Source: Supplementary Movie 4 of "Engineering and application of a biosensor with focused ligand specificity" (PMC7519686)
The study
The authors work with LysG, a transcriptional regulator of Corynebacterium glutamicum that detects the basic amino acids L-lysine, L-histidine and L-arginine. They mutate its ligand-binding site, aiming to change which of these it responds to, and test sensors built from it.

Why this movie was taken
It is one of eight movies of single cells growing in microfluidic chambers. The title card gives the strain: C. glutamicum ATCC 13032 ΔlysEG (own lysE and lysG genes deleted) with plasmid pSenHis, which carries LysG-A219L and the gene for the yellow fluorescent protein EYFP under the lysE promoter. Phase contrast shows the cells; yellow shows EYFP, the sensor output. Cells first grow in CGXII medium with glucose, then the medium is switched to one with 3 mM of a dipeptide. The card does not name the dipeptide (L-His-L-Ala, L-Lys-L-Ala, L-Arg-L-Ala or L-Ala-L-Ala); a no-dipeptide control is also possible. One chamber, 50 × 50 µm and about 1 µm high; images every 10 min; clock in hours; scale bar 10 µm.

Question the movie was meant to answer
Do cells carrying this sensor fluoresce under the condition supplied, when, how strongly, and how alike are they?

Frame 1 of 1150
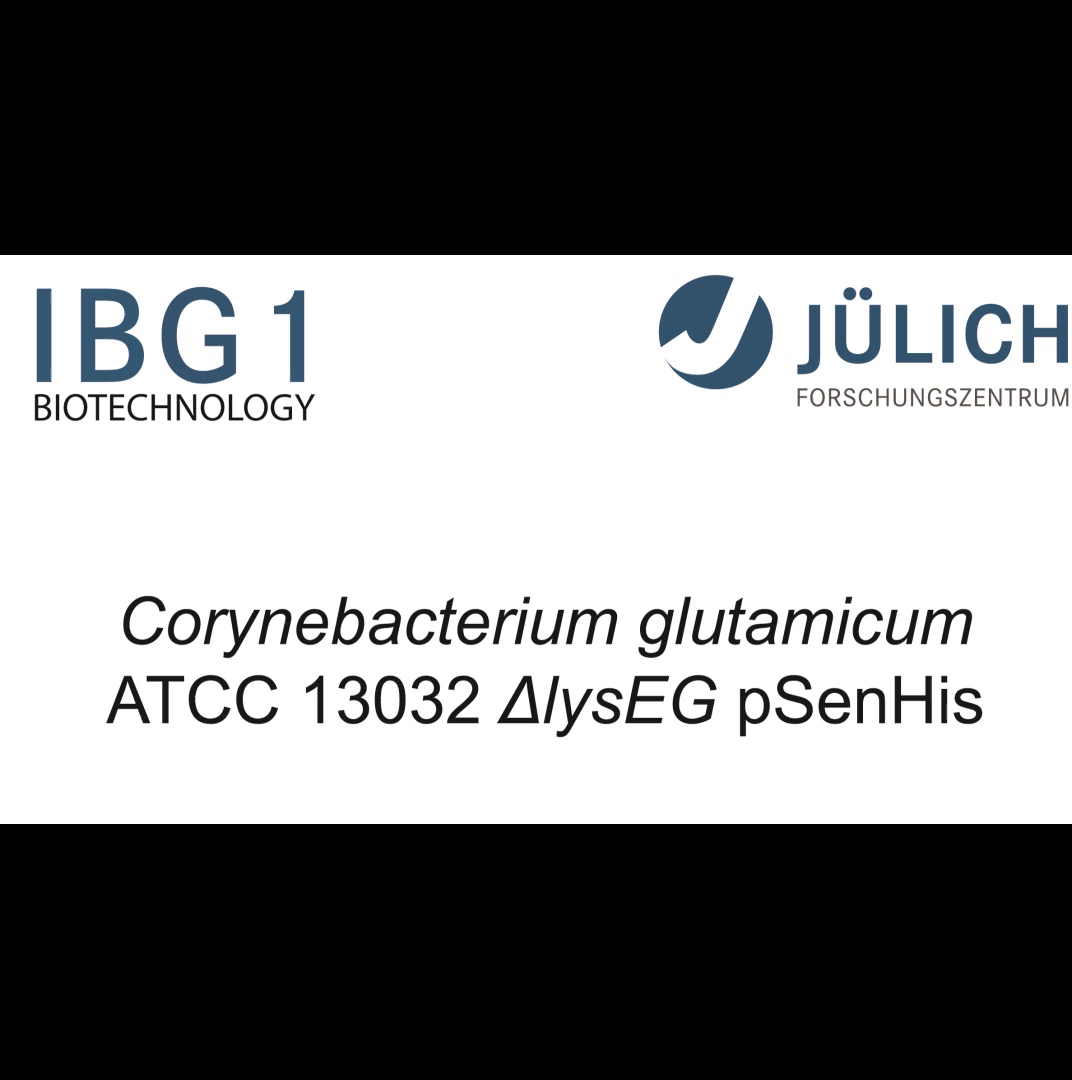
Corynebacterium glutamicum normally uses LysG to sense a build-up of basic amino acids in its cytoplasm: LysG with bound lysine, arginine or histidine activates lysE, whose membrane exporter releases lysine and arginine. From other work, histidine induces the system but is not itself exported by LysE. In this strain, deleting lysE removes that relief valve, and deleting lysG leaves the plasmid's LysG-A219L as the only LysG. Its altered ligand pocket is meant, as the name pSenHis suggests, to favour histidine, and its output is EYFP instead of exporter.

The dipeptide is a delivery route: cells import it and peptidases split it, raising the free amino acid inside. EYFP should then lag behind the ligand, because it must be transcribed, translated and matured. As a probably stable protein it is lost mainly by dilution as cells grow and divide, so brightness reflects recent history as well as current ligand level. Differences between sisters could come from uptake, hydrolysis, plasmid copy number or growth rate.

The state of the cells is still unknown, since this frame only names the strain. It shows neither growth nor EYFP, and does not say which dipeptide, if any, will be supplied. The first useful evidence will be the cells' basal EYFP during growth on glucose.

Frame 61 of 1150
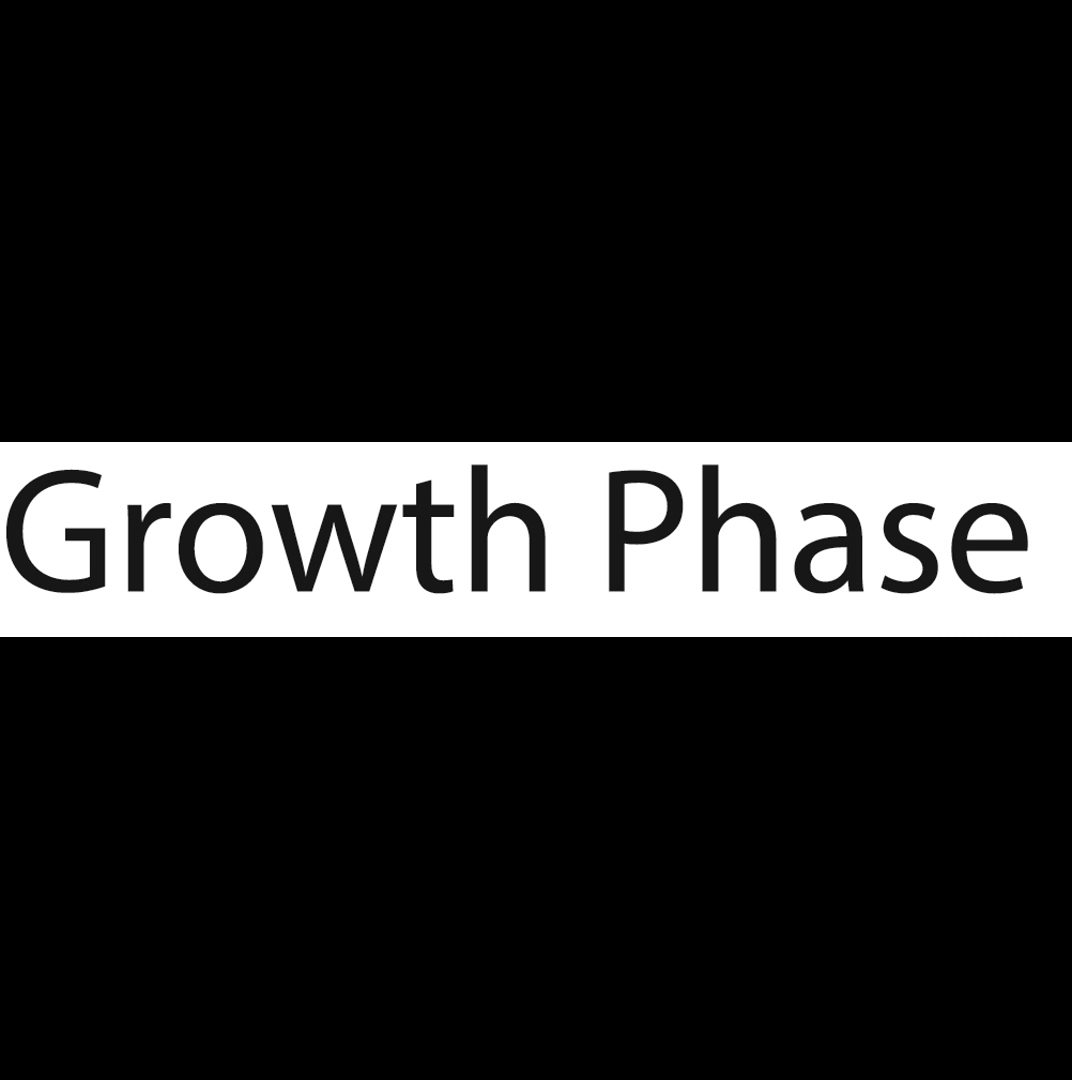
The cells are about to be followed through their uninduced phase, which this card announces as "Growth Phase"; no cell is visible yet, so neither growth nor EYFP can be judged. By the protocol, they will be living on CGXII with glucose and must make all their own lysine, histidine and arginine. Feedback control of those pathways normally keeps the free pools small (in wild-type C. glutamicum, lysine and a co-substrate such as threonine jointly inhibit aspartate kinase, and histidine inhibits the first enzyme of its own pathway), so LysG-A219L should mostly lack ligand and the lysE promoter should stay near its basal rate.

This phase therefore serves as each lineage's own control. Dim cells would mean the sensor is tight and internal pools are low; cells already bright would suggest a leaky promoter, an altered regulator active without added ligand, or amino acid accumulating because LysE is missing.

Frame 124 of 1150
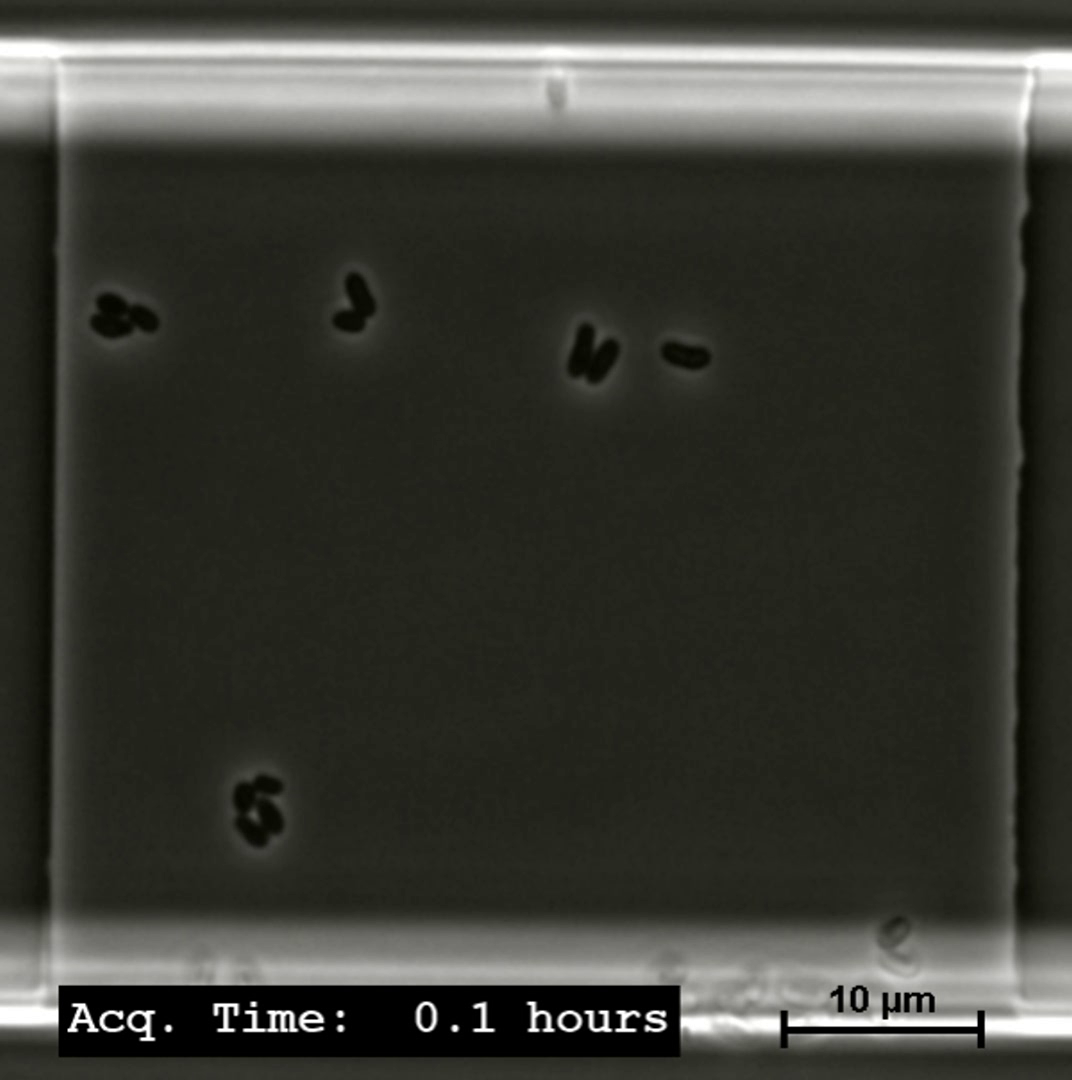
The sensor cells start out unlit: at 0.1 h, about a dozen short rods, mostly near 2 µm long, sit in the chamber with no EYFP visible above the background. LysG-A219L is therefore probably short of ligand and the lysE promoter close to its basal rate, so losing LysE has not by itself driven strong output. A weak leak could still lie below the display range.

The cells lie as one single rod, two pairs and groups of about three and four. The angled pairs fit the V-snapping known from other work: daughters share an outer wall layer that tears abruptly on one side, leaving them hinged. These groups are thus probably small families that divided before imaging, though chance clumping during loading is possible. Several founding groups will allow responses to be compared between and within lineages. Growth cannot be judged from this first view of the cells.

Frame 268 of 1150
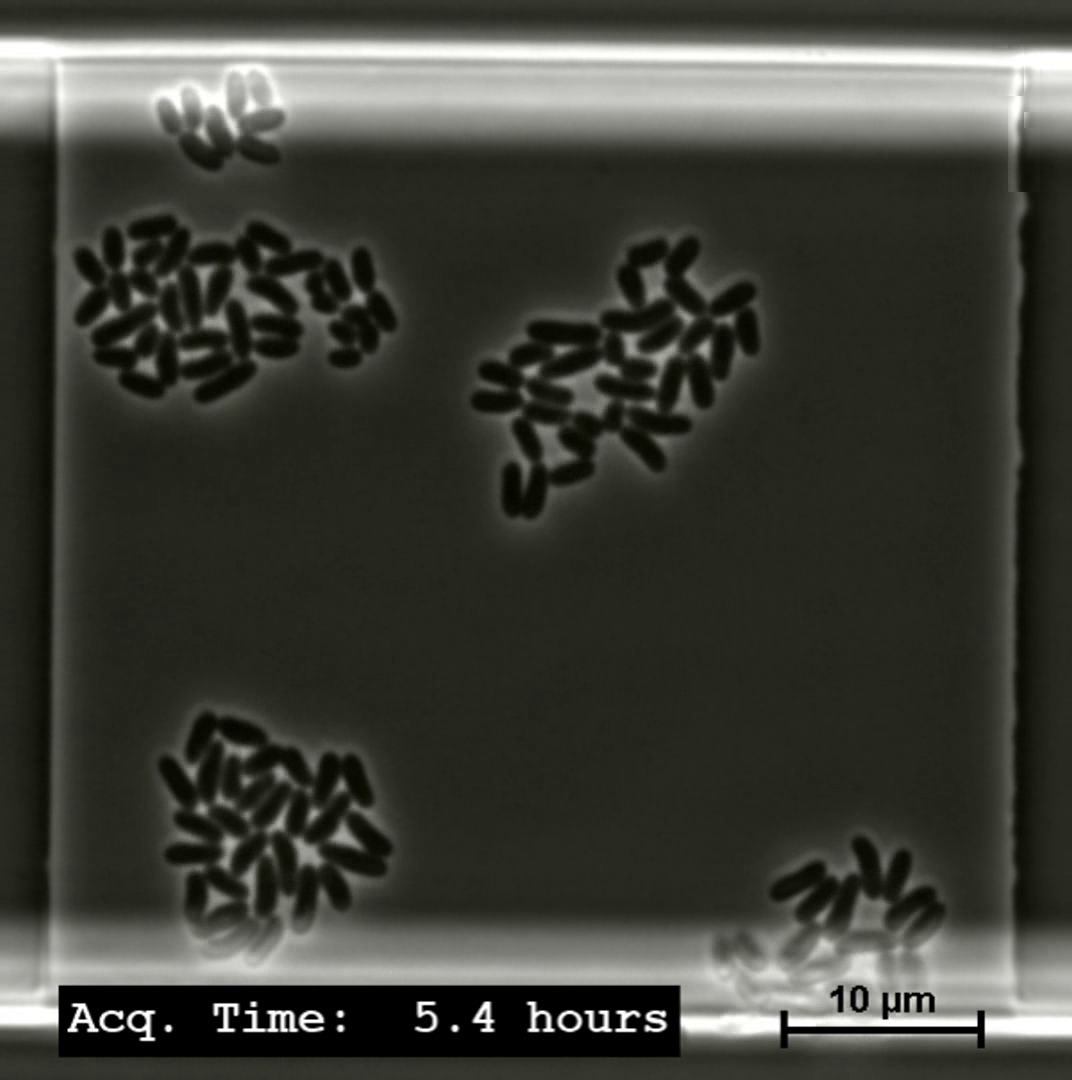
The sensor cells grow and divide while their reporter stays silent: by 5.4 h the founders have become microcolonies, with no visible EYFP. The lower-left family goes from about four cells to just over thirty, roughly three doublings at about 1.7 h each, so glucose and the cells' own amino-acid synthesis support sustained growth without LysE.

V-snapping gains support: the lone rod lengthens until about 0.8 h, is bent at its middle by 1.1 h and is a clearly hinged pair by 1.4 h. Repeated hinging probably produces the angled, palisade-like packing. Its family merges with the neighbouring pair's, so later clusters are no longer single lineages.

Growth is uneven. One founding pair reaches four cells by 1.1 h but only about ten by 5.4 h, hardly changing between 3.8 and 4.4 h, and its cells stay short. Damage, plasmid burden or limited precursor supply could explain this. Because slow cells dilute stable EYFP less, their darkness especially suggests low basal output, not merely rapid dilution.

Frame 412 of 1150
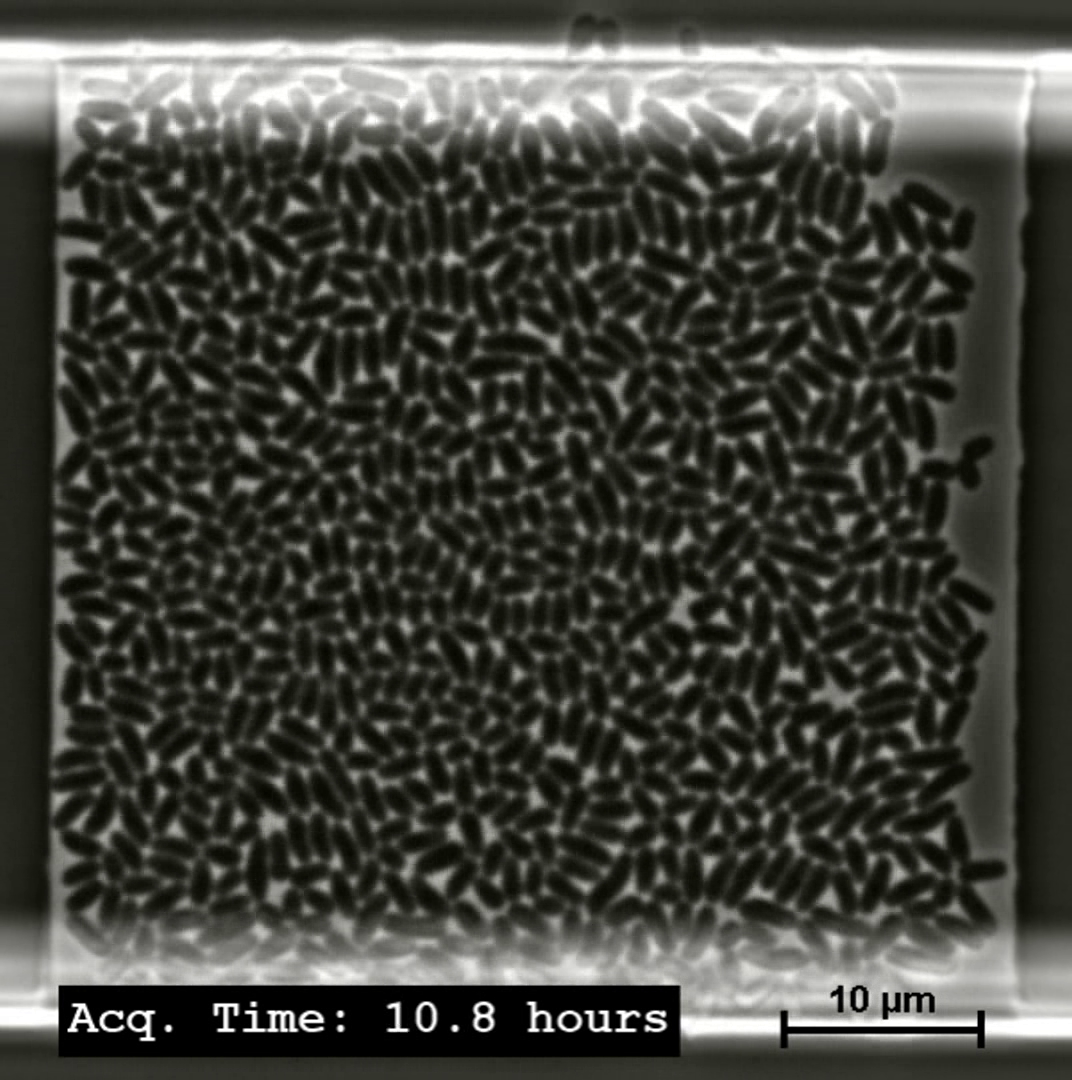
The sensor cells have grown from separate microcolonies into one crowded, nearly chamber-wide sheet, still with no visible EYFP. Roughly 130 cells become perhaps 900-1,000 by 10.8 h, about three doublings at a rate close to the earlier one. The two upper families touch by about 7.1 h, and the last separate group, at the lower right, meets the sheet at about 9.1 h and is absorbed by 9.4 h, so position no longer identifies lineage.

The monolayer spreads more slowly after about 9 h. Growth pressure now probably packs cells into side-by-side stacks and pushes some out, as cells beyond the chamber's upper edge suggest. Many interior cells are shorter than those along the open margin. Local nutrient depletion, crowding or inheritance from short-celled families could explain this; cell size alone cannot show that they grow more slowly.

The silence across hundreds of cells strengthens the case for low basal output: neither crowding nor loss of LysE has produced an obvious spontaneous high expresser.

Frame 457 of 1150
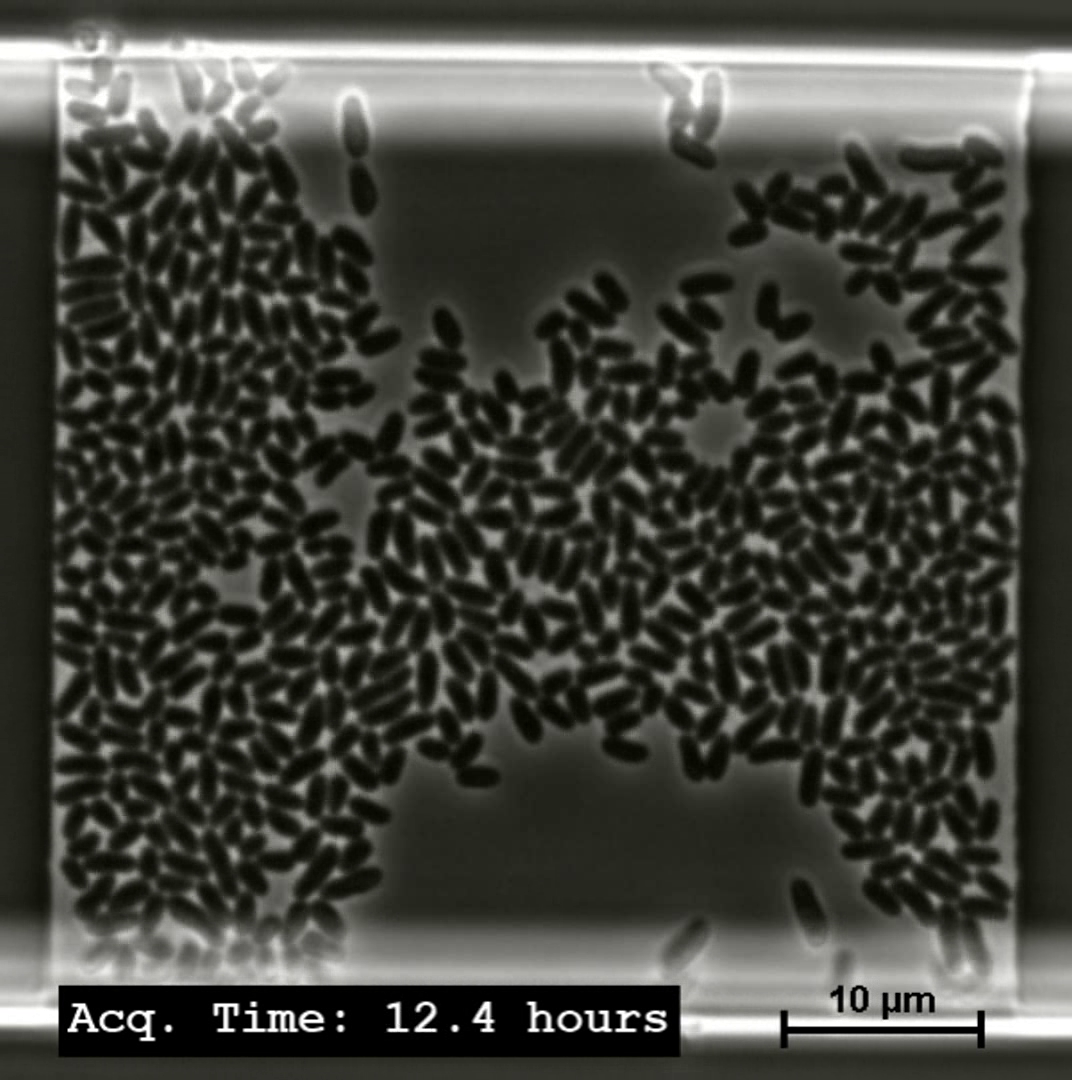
The growing sheet first fills the chamber, then abruptly loses many of its cells. By about 11.8 h it has closed the last gap along the side wall. Between 12.1 and 12.4 h, cells disappear from the middle of both open ends, vacating about a fifth of the chamber, while a central band and cells against both side walls remain.

Mass lysis is unlikely: the loss takes two or three imaging intervals at most, leaves no obvious ghosts, and the remaining rods look intact. Growth pressure probably built up in the jammed monolayer until blocks of cells were expelled into the supply channels. A flow or pressure disturbance, perhaps from a medium switch, could have triggered it; nothing yet shows that a switch occurred.

The survivors, including hinged pairs at the new margins, gain room and probably fresher medium. They remain without visible EYFP, so decompression has not switched on the sensor so far. Later population brightness will come from this retained subset and its descendants.

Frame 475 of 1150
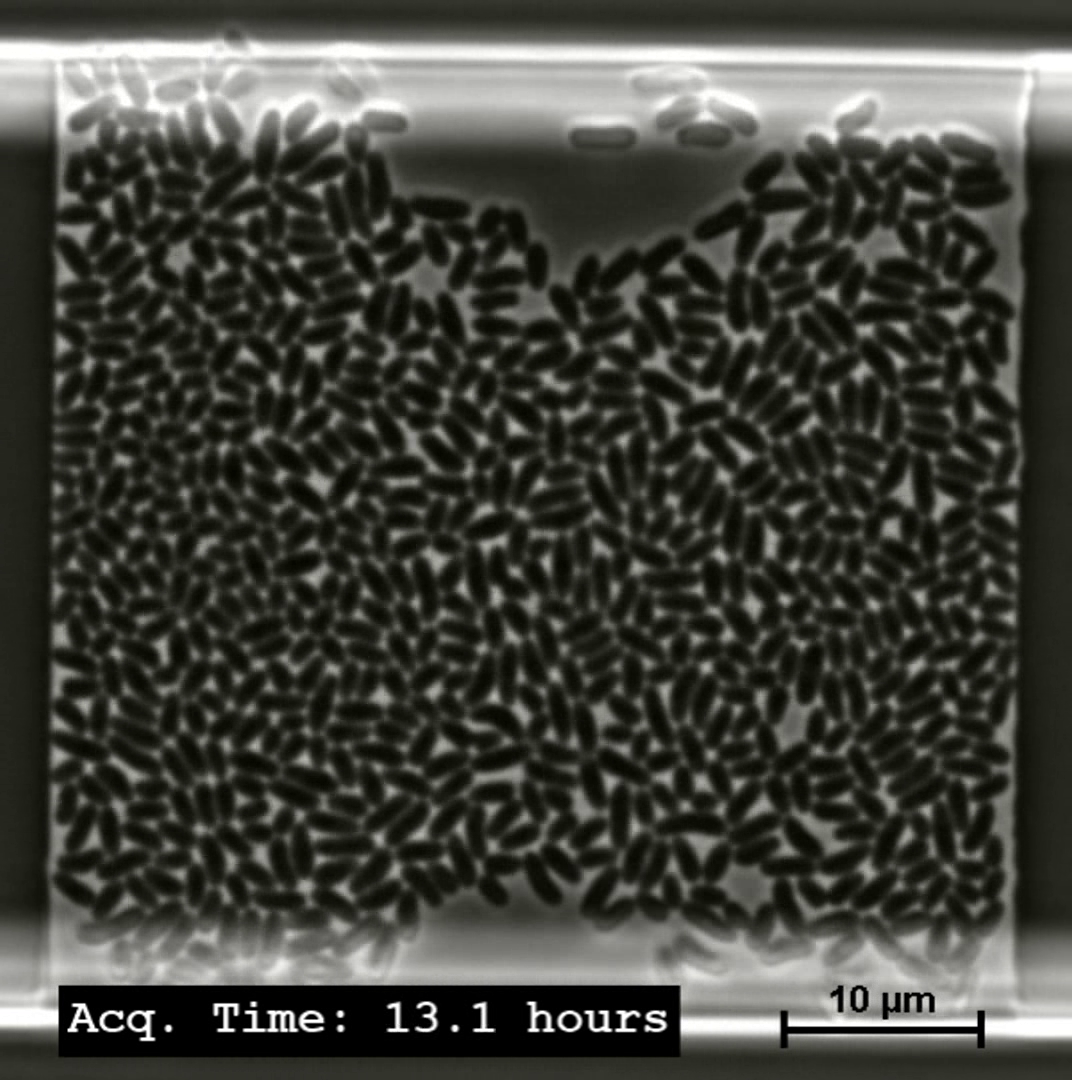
The surviving cells regrow into the vacated space: over 0.7 h the sheet expands from about four-fifths of the chamber to about 95% of it, closing most internal holes and leaving small bays at the two open ends. That gain, roughly a fifth, is no more than the earlier 1.7 h doubling time predicts, so ordinary elongation and division can explain it, with some repacking. The expulsion therefore probably caused neither widespread damage nor a long growth arrest, which further argues against lysis.

Because side walls confine the cells, growth pushes the sheet mainly outward toward the supply channels. Cells near the upper opening are again longer than many in the packed interior, even after this reshuffling. This favours local conditions, such as nutrients or pressure, over inherited family differences, though it does not settle the question.

No EYFP is visible, so the renewed growth and exposure have not induced the sensor, and there is still no sign of a dipeptide response.

